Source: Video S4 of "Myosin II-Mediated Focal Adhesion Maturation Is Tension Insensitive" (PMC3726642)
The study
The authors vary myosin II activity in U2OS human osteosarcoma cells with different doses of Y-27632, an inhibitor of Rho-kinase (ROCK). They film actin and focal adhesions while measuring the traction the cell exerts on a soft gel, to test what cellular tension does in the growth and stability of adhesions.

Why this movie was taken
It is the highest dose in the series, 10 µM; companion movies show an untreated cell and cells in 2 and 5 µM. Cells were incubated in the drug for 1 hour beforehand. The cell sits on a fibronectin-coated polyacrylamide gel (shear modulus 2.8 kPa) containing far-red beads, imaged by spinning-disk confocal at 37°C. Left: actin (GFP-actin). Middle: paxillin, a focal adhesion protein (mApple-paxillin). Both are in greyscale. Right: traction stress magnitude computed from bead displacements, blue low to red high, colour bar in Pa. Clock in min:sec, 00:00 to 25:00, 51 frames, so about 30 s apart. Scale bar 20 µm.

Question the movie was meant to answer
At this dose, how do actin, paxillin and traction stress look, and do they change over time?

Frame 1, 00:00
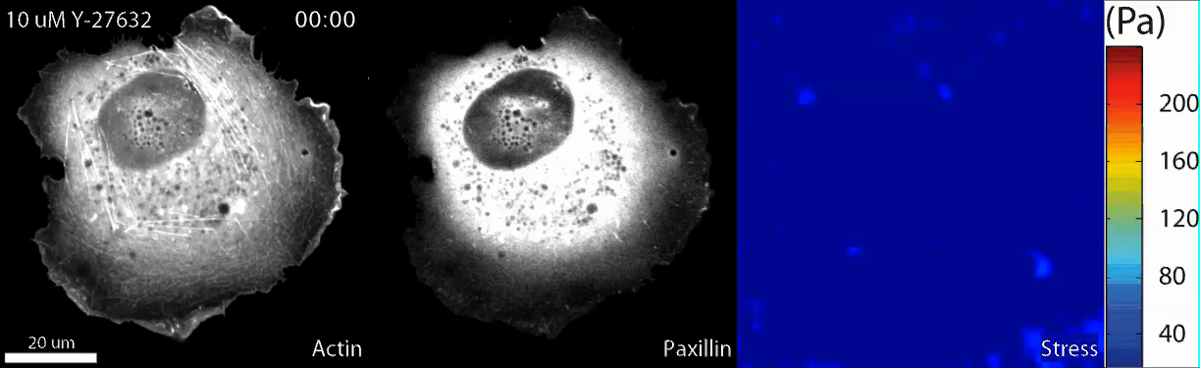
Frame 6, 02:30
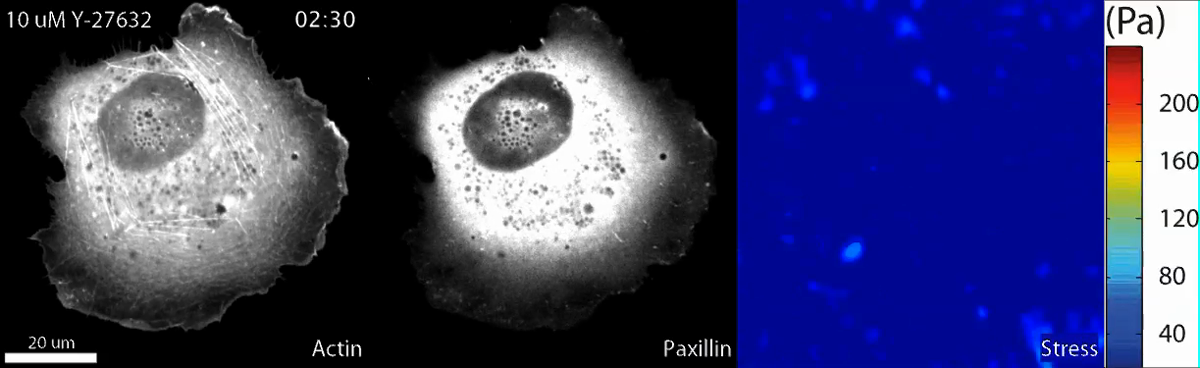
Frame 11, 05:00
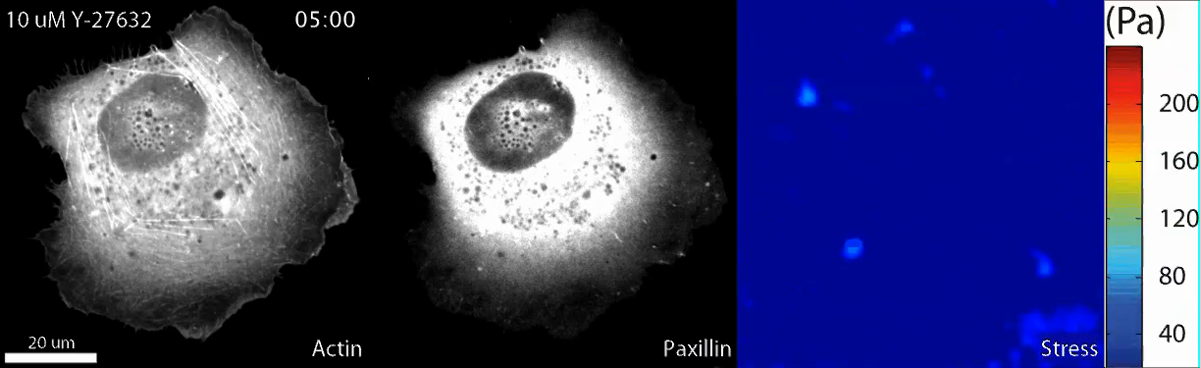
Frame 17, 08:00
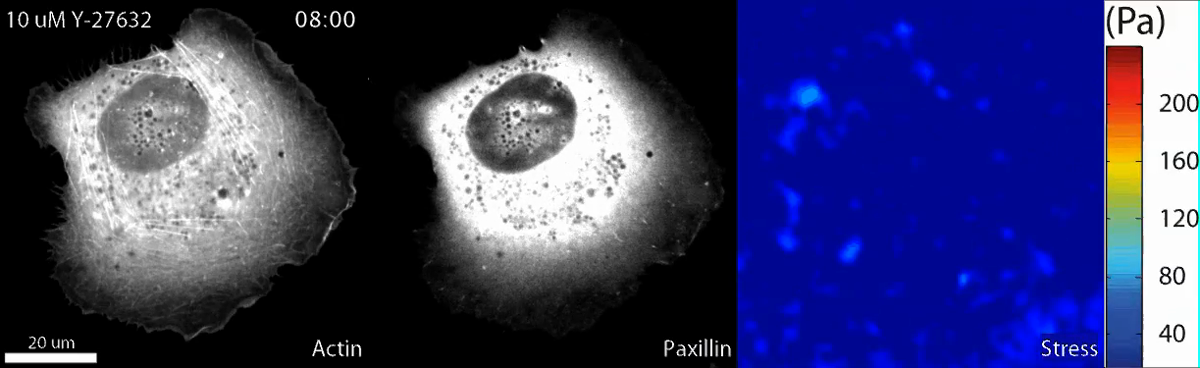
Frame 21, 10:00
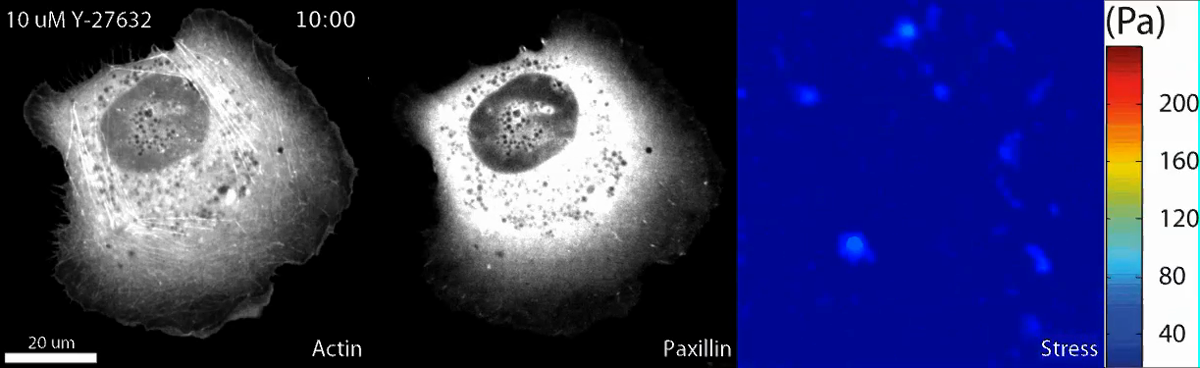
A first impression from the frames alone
Bodies overlapping the nucleus stay fixed while the nucleus slides past them. Seen: the largest body in the cluster, and the pair near the nuclear edge, keep almost the same place in the fixed close-up window from 00:00 to 25:00. Over the same time the nuclear outline shifts by roughly 1.5–1.8 µm, so these bodies change position relative to the nuclear edge. Cytoplasmic paxillin haze surrounds the cluster, which suggests a layer of cytoplasm under or over the nucleus, or a fold in it, rather than objects inside it. Known: moving nuclei are often coupled to actin through LINC-complex proteins. Inference: the bodies may be held by a ventral cortex or cytoskeletal layer that does not move with the nucleus, so the nucleus slides over it at low tension. The notes report the nuclear shift and the bodies, but not their relative motion.

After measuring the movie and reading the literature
Nucleus slides past two fixed marks
In one drug-relaxed cancer cell the nucleus moved about 2 µm in 25 minutes while 2 of 19 tracked dark marks overlapping it stayed put, perhaps because those two are flaws in the gel under the cell; the other 17 drifted to varying degrees in the direction of the nucleus.

First, what is missing. No bead image, z-stack, nuclear-envelope marker or view after cell removal is available, so the nature of the marks is untested. Repetition is untestable: 0 of 5 companion movies has both a clearly moving nucleus and bodies over it that can be followed.

What is seen, in 1 cell: the nucleus moves. Its paxillin outline shifts 1.93 µm in 25 min; all four edges go the same way and area falls 3%. The lower edge moves least, so some shape change remains. The largest body and the pair near the upper edge stay. Their net paxillin displacements are 0.02 and 0.06 µm, with excursions up to 0.16 µm (actin up to 0.19 µm). A kymograph through the largest body is a straight line between slanting nuclear edges.

The reader's wider claim fails. Of 19 linked tracks over the nucleus, 2 are fixed and 17 are not. The 17 move along the nuclear direction by a median 0.47 of its displacement (range 0.11-1.23), whereas cytoplasmic spots below the nucleus show almost no net motion that way. A single immobile layer holding all the bodies does not fit.

What are the two fixed marks? They look different from their round neighbours. In the 5 µM movie 5 of 47 tracks are equally immobile, including one at the nuclear edge, and hand-picked marks there kept place to about 0.1 µm, in a dose with reported actin flow of about 0.3 µm/min. I infer flaws or debris on the gel, at about 60%. Several measurements go against this. Mobility in the 10 µM cell is nearly continuous rather than split in two. The largest mark failed the actin census. Traction is raised only at the S4 pair, not at the S2 or S3 marks. One S3 mark and one paxillin track there could not be followed steadily. Anchored cellular bodies remain the main rival, at about 25%, especially for the pair, which lies beside an actin fibre and between two weak traction spots.

Nothing here tests LINC coupling or a link to low tension.

All four figures and the text were read. The paper does not mention nuclear motion or these marks; Fig. 2c appears to show the cell as a still. Nuclei passing fixed substrate objects by local invagination is published with engineered microposts (PMC9376816). What is left is one incidental case with unidentified marks: real relative motion, of modest interest.

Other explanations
1. Two cellular bodies held by ventral adhesions or cortex, nucleus sliding over (the reader's idea), about 25%. For: the pair lies beside an actin fibre and between two weak traction spots; a nearly continuous range of mobility. Against: one immobile layer should hold the whole cluster, yet 17 of 19 tracks move in the nuclear direction.
2. Held by dorsal actin, about 5%. For: thin fibres cross or flank the nucleus. Against: adhesions share the image plane, suggesting a ventral section; no z data.
3. Camera or optical dirt, about 5%. Against: both marks have a cell-like rim and appear at corresponding places in both channels; a shared camera would do that too, so not excluded.
4. Tilt, shape change or focus shift imitates nuclear motion, about 5%. Against: all four edges shift the same way, area -3%. For: the bottom edge moves only 0.76 µm.
5. Objects inside the nucleus: below 2%; the fixed marks do not move with it and the cluster lies in paxillin-bright haze.

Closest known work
Nearest, opened: PMC9376816 (passages read). Nuclei of migrating cells pass fixed fibronectin-coated microposts, about 1 µm wide and 5 µm tall, through deep transient invaginations that do not impede them. Same: nucleus passes immobile objects while keeping its shape. Differs: engineered posts, envelope marker, no ROCK inhibitor. Left as new: only that one U2OS nucleus at 10 µM Y-27632 passes two unidentified fixed marks, with neighbouring bodies moving partly along.
Opened: PMC8043254 (keyword passages): dorsal actin cables coupled by LINC position nuclei; nothing on organelles sliding in the passages returned.
Not opened, title and abstract opening only: PMC12302533 (nanotopography), PMC10120019 and PMC7266991 (lipid droplets and nuclei).

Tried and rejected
Adaptive template tracking of all bodies: tracks jumped. Forward-backward tracking left too few core tracks; replaced by detection and linking. Fixed templates for small bodies and nuclear shading jumped over 1-2 µm, so motion of the nuclear interior is seen only by eye. Threshold segmentation of the nucleus failed. Stress-fibre profile shifts decorrelated, no drift reference. Left-right gradient in coupling not supported (Spearman 0.26, p=0.31). Traction at marks as a test of gel flaws: mixed, mostly negative. My first filing called this an artefact; the relative motion is real, so I changed that and lowered the gel-flaw reading to 60%.

